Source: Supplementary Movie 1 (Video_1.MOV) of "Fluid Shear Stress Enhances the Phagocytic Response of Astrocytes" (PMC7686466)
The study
The authors use a femtosecond laser (800 nm) to lyse single primary mouse cortical astrocytes (from E18 embryos) in a coated microfluidic channel, and film adjacent cells that share a membranous connection with the target, with or without culture medium flowing over them. They ask what fluid shear does to the handling of cell debris by neighbours.

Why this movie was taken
It is the example with lateral flow. The laser is aimed at the nucleus of the central astrocyte, with one neighbour on each side. Medium is pumped at 0.8 mL/min, starting immediately after the laser. In the paper's lateral-flow figure, flow runs right to left (right cell upstream, left cell downstream); this movie probably has the same layout, but that is not stated. Single-panel phase contrast, 63x, no fluorescent marker; a short line marks the laser target. Clock in seconds, negative before the laser, ending at 1336 s; images were acquired every 2 s, but the movie appears to have fewer frames. Scale bar 10 µm.

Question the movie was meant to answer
What do the neighbouring cells do after the central cell is lysed under flow, when, and does it depend on their position relative to the flow?

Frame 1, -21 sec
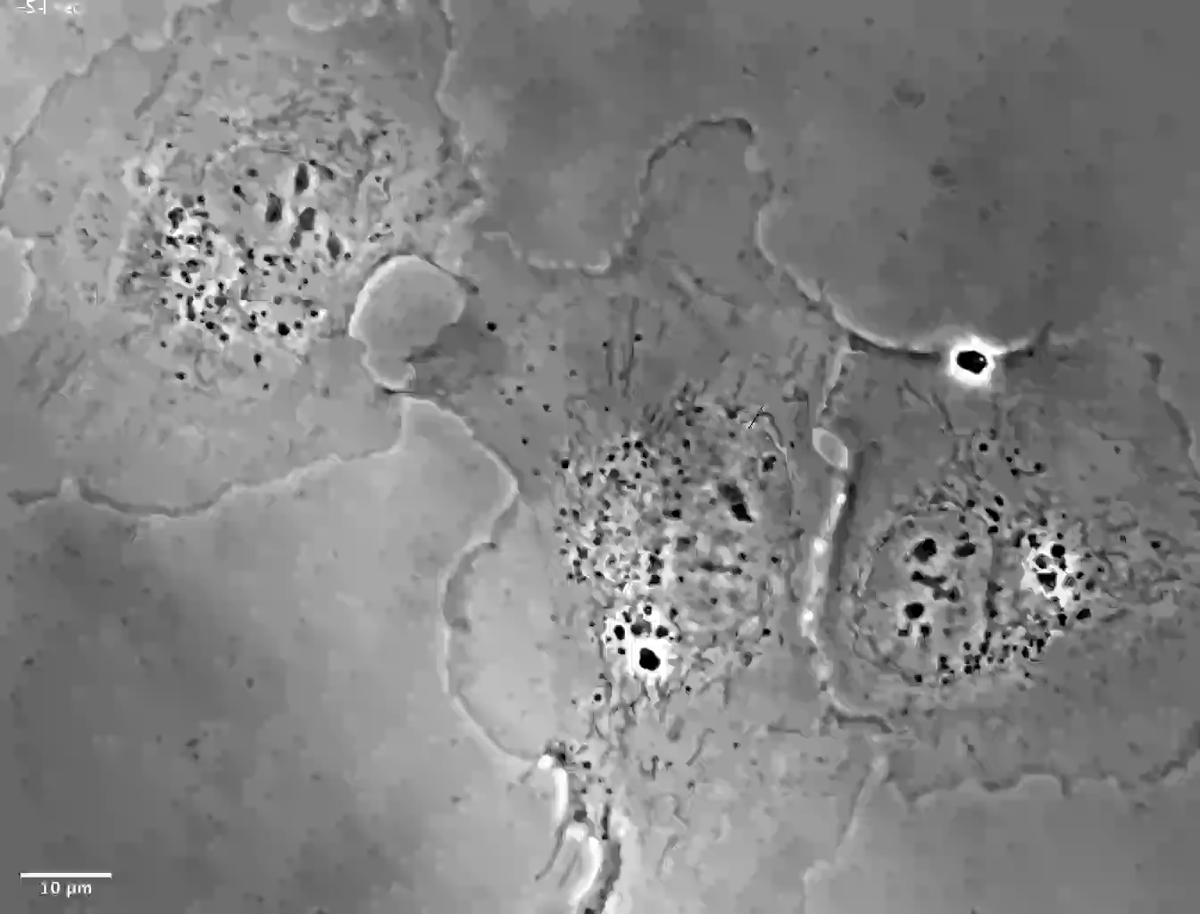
Three living cortical astrocytes lie spread thinly on the coated channel floor, joined at their membranes, before the laser and before flow. Each has a broad, flat lamella held down by adhesions and shaped by actin, around a thicker centre with a nucleus, dark nucleoli, and crowded granules that are probably lysosomes, endosomes and lipid droplets. Thin threads in the cytoplasm are probably mitochondria. Contrast comes only from thickness and refractive index, so none of these identities is confirmed by a marker.

The central cell, the target, is intact: its granules ring the nucleus, its margins are smooth and spread, and the laser mark sits at the upper edge of the nuclear region. Its contacts differ. The right neighbour, probably upstream, meets it along a long, bright ridge where the membranes probably ruffle or overlap; the left one, probably downstream, joins it over a shorter stretch beside a cell-free gap, with its nucleus farther away.

Astrocytes are known from other work to engulf debris, extending actin-driven membrane, taking material into vacuoles and acidifying them. Lysis will abruptly release cell contents beside both neighbours, while flow adds shear and may carry soluble signals downstream. The test is whether each neighbour advances, engulfs or withdraws, and whether side matters.

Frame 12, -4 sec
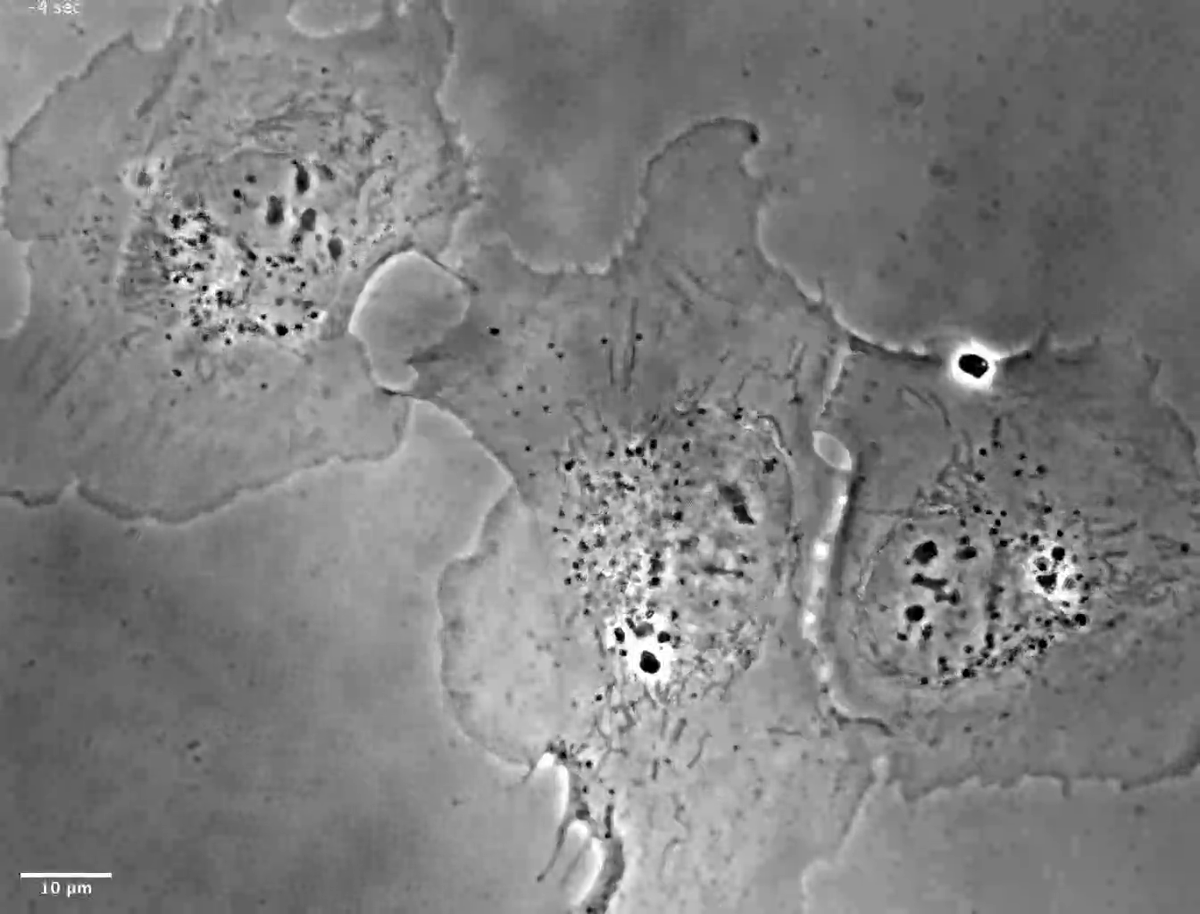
All three astrocytes are still alive and doing routine housekeeping, which sets the baseline for the neighbours. In the left cell, the small perinuclear granules shift and regroup while the nucleoli hold their places. That fits vesicles jostling in crowded cytoplasm, probably with some motor-driven runs along microtubules, rather than movement of the whole cell.

The target's lamella makes a modest advance on its lower left side, filling a shallow notch in its free margin by a micron or two, probably through local actin polymerisation. Its nucleus, granule cluster and adhesions look undisturbed. Both junctions persist: the bright ridge with the right neighbour keeps its length, and the gap beside the left contact stays open.

Neither neighbour advances or withdraws, so edge movement of this size is background when judging later responses. The burned-in clock of the previous frame seems to read about -54 s, not -21 s, so this interval probably spans about 50 s.

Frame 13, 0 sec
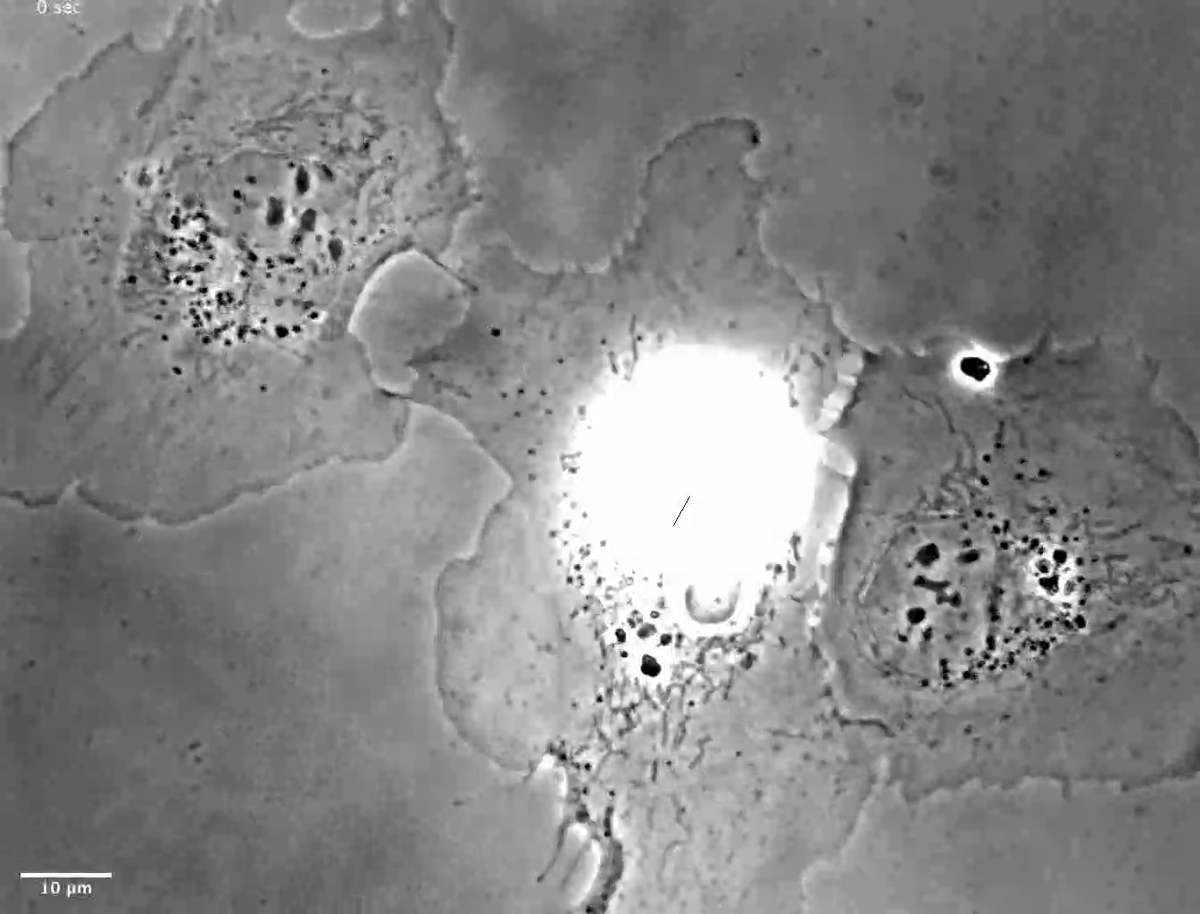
The laser has just hit the central astrocyte, and its perinuclear region is abruptly disrupted within 4 s of an intact frame. Tightly focused femtosecond pulses are known to ionise water and form cavitation bubbles that tear membranes and nuclear structures. A saturated area about 30 µm wide now hides the nucleus and many granules; it probably combines a gas bubble or sudden swelling with phase halo, so its size does not measure the wound. The curved rim at its lower edge could be a small bubble or bleb.

Damage is not yet collapse: the target's outer lamella still holds its adhesions, and the large lower granules stay in place. Along the right contact, the bright ridge widens into separate segments, suggesting that the membranes are being pushed or partly parted. Neither neighbour visibly advances or withdraws, so a flow response cannot be judged yet. The target line drawn in this frame lies inside the nuclear region, about 13 µm from the short line in the first frame, and is the better guide to where the pulse landed.

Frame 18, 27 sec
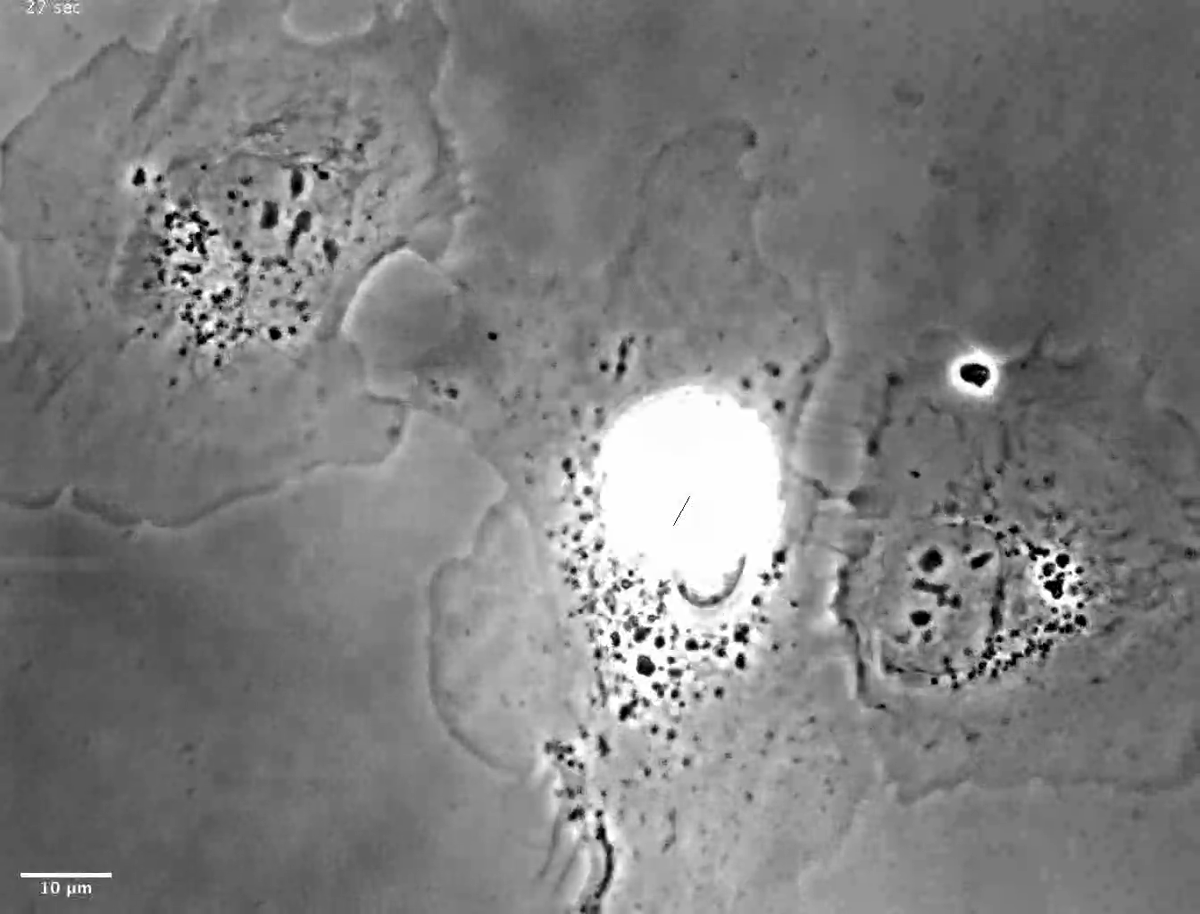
The target astrocyte is failing as a cell, and its junction with the right neighbour is coming apart. Thread-like organelles below its nucleus persist for about 9 s, then give way to swollen round dots by 13 s. If they are mitochondria, calcium influx and osmotic swelling probably drive this; a slight focus shift may exaggerate it, since threads also fade in both neighbours. The target's upper lamella loses contrast, consistent with cytoplasm leaking out, yet its footprint remains. The saturated area shrinks from about 30 to about 22 µm, as a collapsing bubble or subsiding swelling would.

The right contact opens within about 4 s and widens more slowly, to nearly 10 µm at its upper part. Both margins recede, leaving cross-striations and a bridging strand, probably stretched membrane or retraction fibres. The right neighbour's edge moves back about 3 µm beside its nucleus and about 5 µm higher up, against the presumed flow, so released tension or contraction explains it better than drag. The left neighbour's edge holds, and neither cell yet advances.

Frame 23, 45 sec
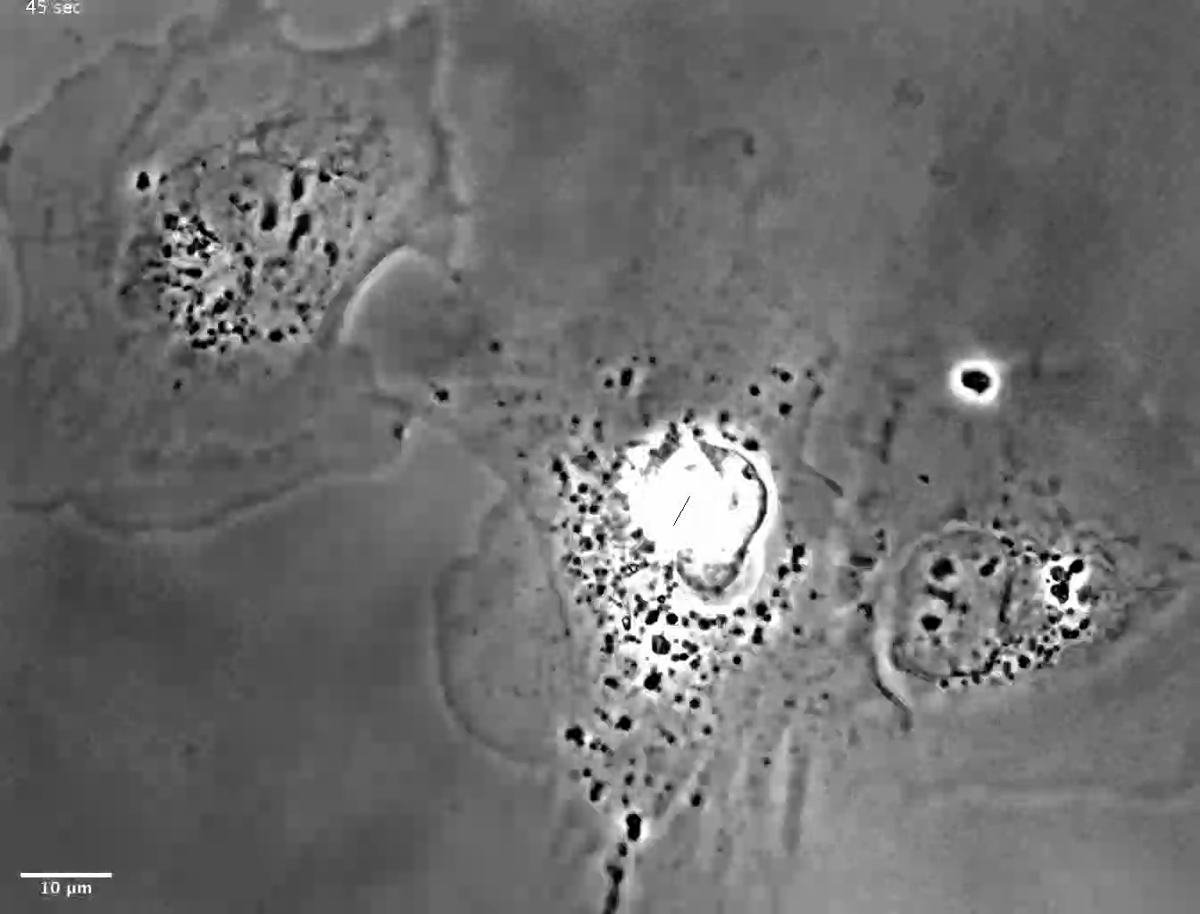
The target astrocyte is now a leaky, collapsing carcass, and the right neighbour keeps pulling away from it. Its refractile nuclear region shrinks to about 15 µm and gains a jagged interior with a folded rim along the side facing that neighbour. A small gas bubble should dissolve sooner, so part of this is probably condensed nuclear material and torn envelope. Granules spread toward the narrowing lower tail, which shifts toward the right neighbour beside newly visible straight striations, probably fibres or membrane under tension.

The right neighbour's margin beside its nucleus retreats another 4 µm or so, leaving dark fragments near its former position. Its nucleus narrows and its nucleoli shift about 1 µm the same way, which suggests contraction of the cell body, not just a snapped edge.

The left neighbour holds its margin and junction. Target granules are not visibly swept toward it, so drag is not yet dominating. A focus excursion, possibly from the pump starting, makes the fading of thin lamellae unreliable.

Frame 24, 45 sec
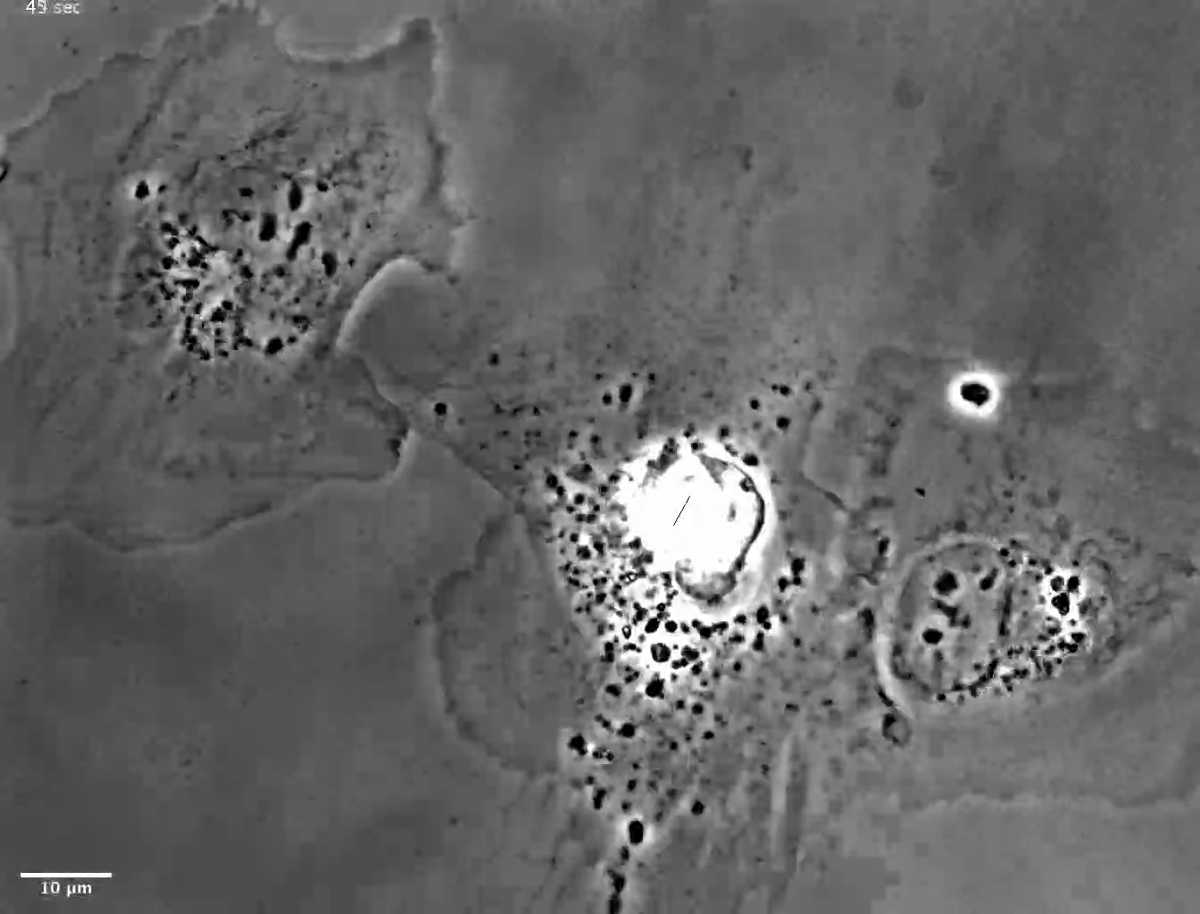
The injured system pauses rather than entering a new phase over the next 4-5 s. The target's refractile nuclear remnant stays near 15 µm across. The right neighbour neither visibly retracts further nor advances: its nucleus and granules keep their spacing, and the shared downward displacement of the field is drift, not migration. At the lower end of its retracted margin, the thin membrane fold now looks like a rounded loop, possibly a first ruffle or membrane curling as tension is lost, though refocusing could produce this.

Sharper focus shows that the left neighbour's thin lamella is intact and still meets the target at a crisp contact. Fine cytoplasmic texture reappears in this neighbour, so its earlier fading was largely optical. The target shows no comparable return of threads among its round granules, which supports real organelle damage there. Its lower-left lamella remains attached, so lysis has not removed the footprint. Neither neighbour shows engulfment.

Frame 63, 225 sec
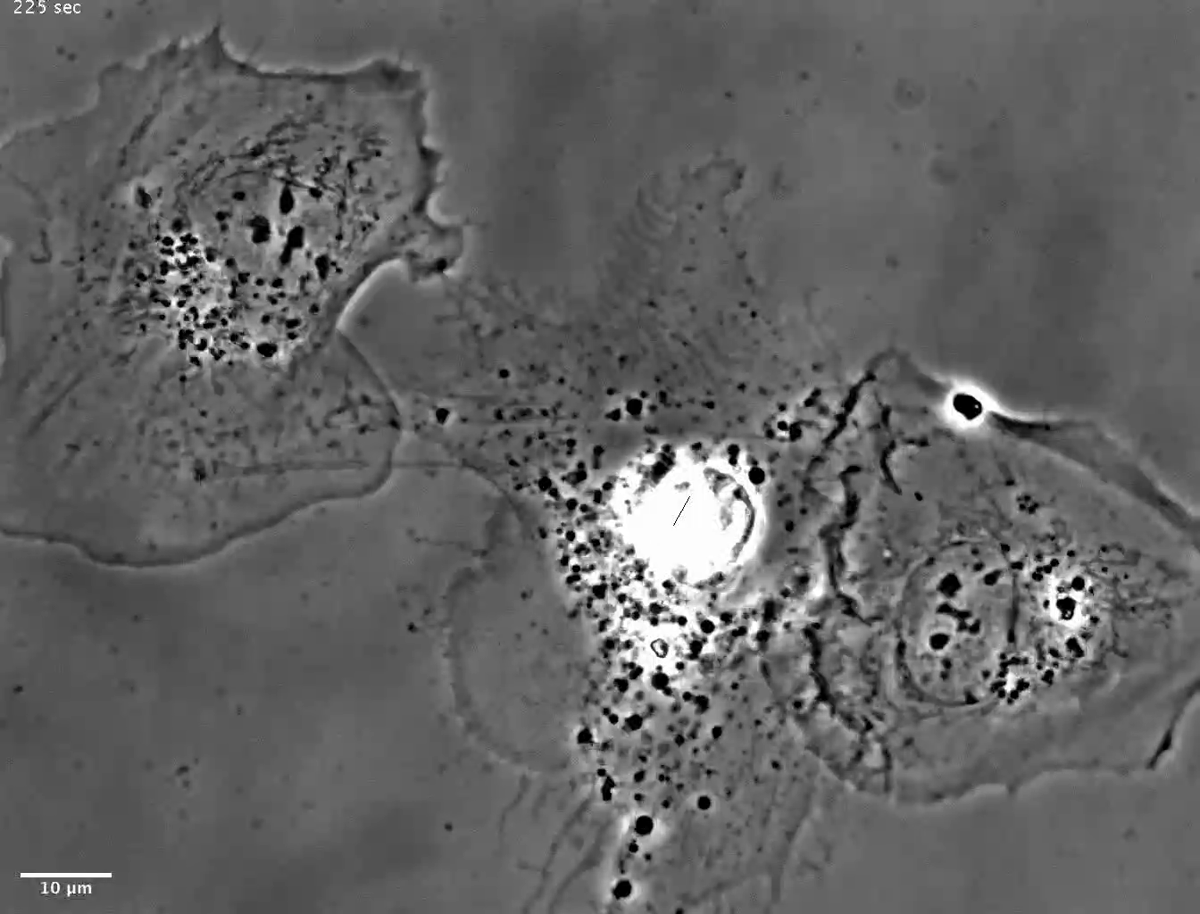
The right neighbour, presumably upstream, has switched from retreat to pursuit. By about 63 s its margin facing the target breaks into dark folds that change shape from frame to frame, as expected of actin-driven ruffles. By about 200 s these link into longer folds, and a rounded lobe beside its nucleus now reaches more than 10 µm beyond the retracted edge, over or under the target's footprint. Meanwhile its free upper margin draws inward and thickens while the nucleus stays put, so the cell is polarising toward the injury. Released ATP or exposed lipids probably cue this; shear could also bias it.

The left neighbour begins to polarise too. After about 150 s its margin facing the small cleft creeps roughly 1 µm toward the target, its upper corner ruffles, and its far margin, away from the target, draws in about 2 µm. From about 150 s a thin, straight thread runs from the target's edge across this neighbour's lamella, probably membrane or chromatin drawn out by flow.

The target's remnant stays near 15 µm and its granules stay rounded, but its lower-left lamella slips back about 1.5 µm. No debris is visibly enclosed yet.

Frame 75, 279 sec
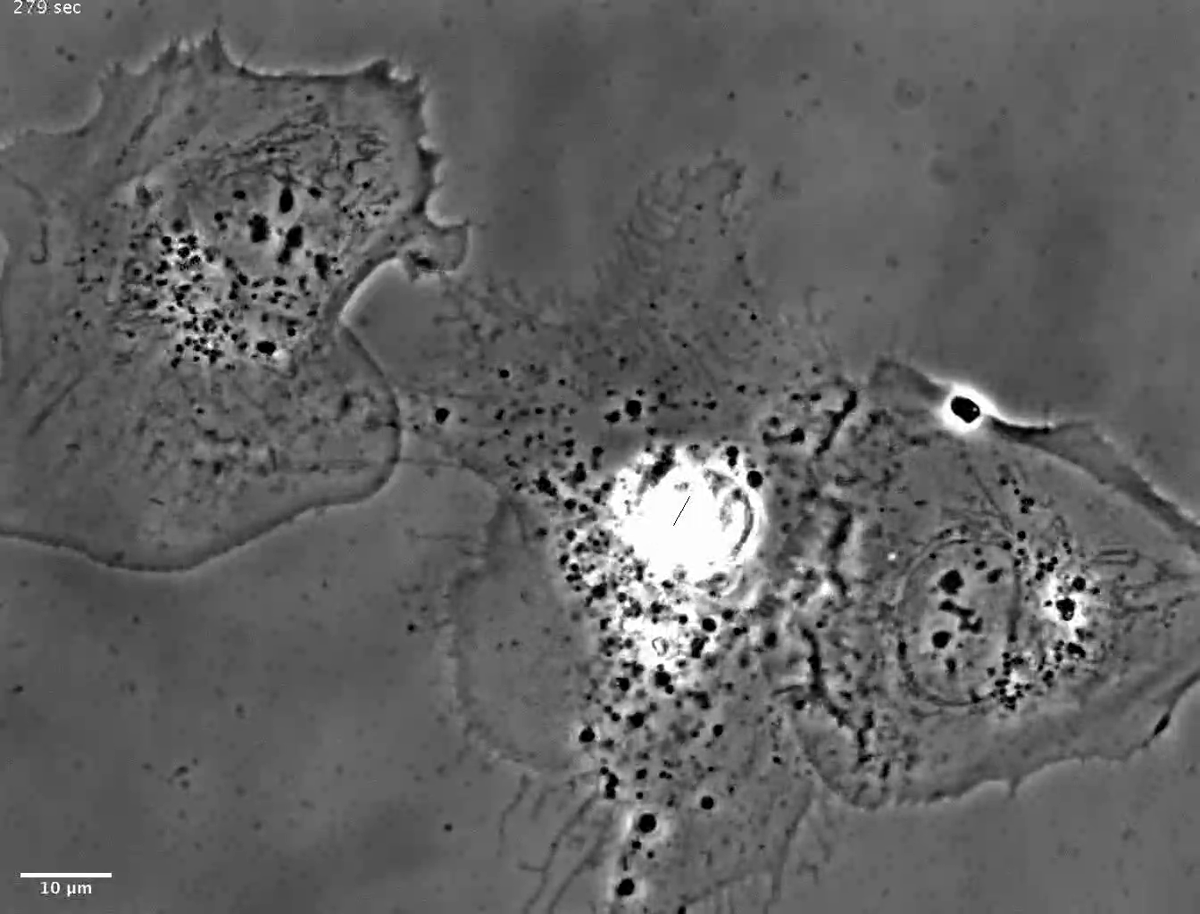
The right neighbour keeps working its membrane against the dead cell without gaining ground: pursuit has become ruffling in place. Its long dark folds break up and re-form as shorter segments, and a side fold nearer its upper corner disappears within about 20 s, fast enough for actin-driven ruffles, although a brief defocus near 243 s obscures part of the change. The lobe's lower margin barely moves. Such ruffles could be sampling debris, but no closed cup or debris-filled vacuole is visible.

Its nucleus stays put while granules spread along the side away from the target, probably through transport or cytoplasmic rearrangement.

The left neighbour's far margin draws in by another 2 µm in less than a minute, and its free upper edge becomes more scalloped, drawn in between persistent points, as expected when contraction pulls against adhesions. Its cleft-facing margin creeps less than 1 µm toward the target, so rear withdrawal is the clearer change. The target's granules and footprint largely remain, so flow is not visibly clearing them.

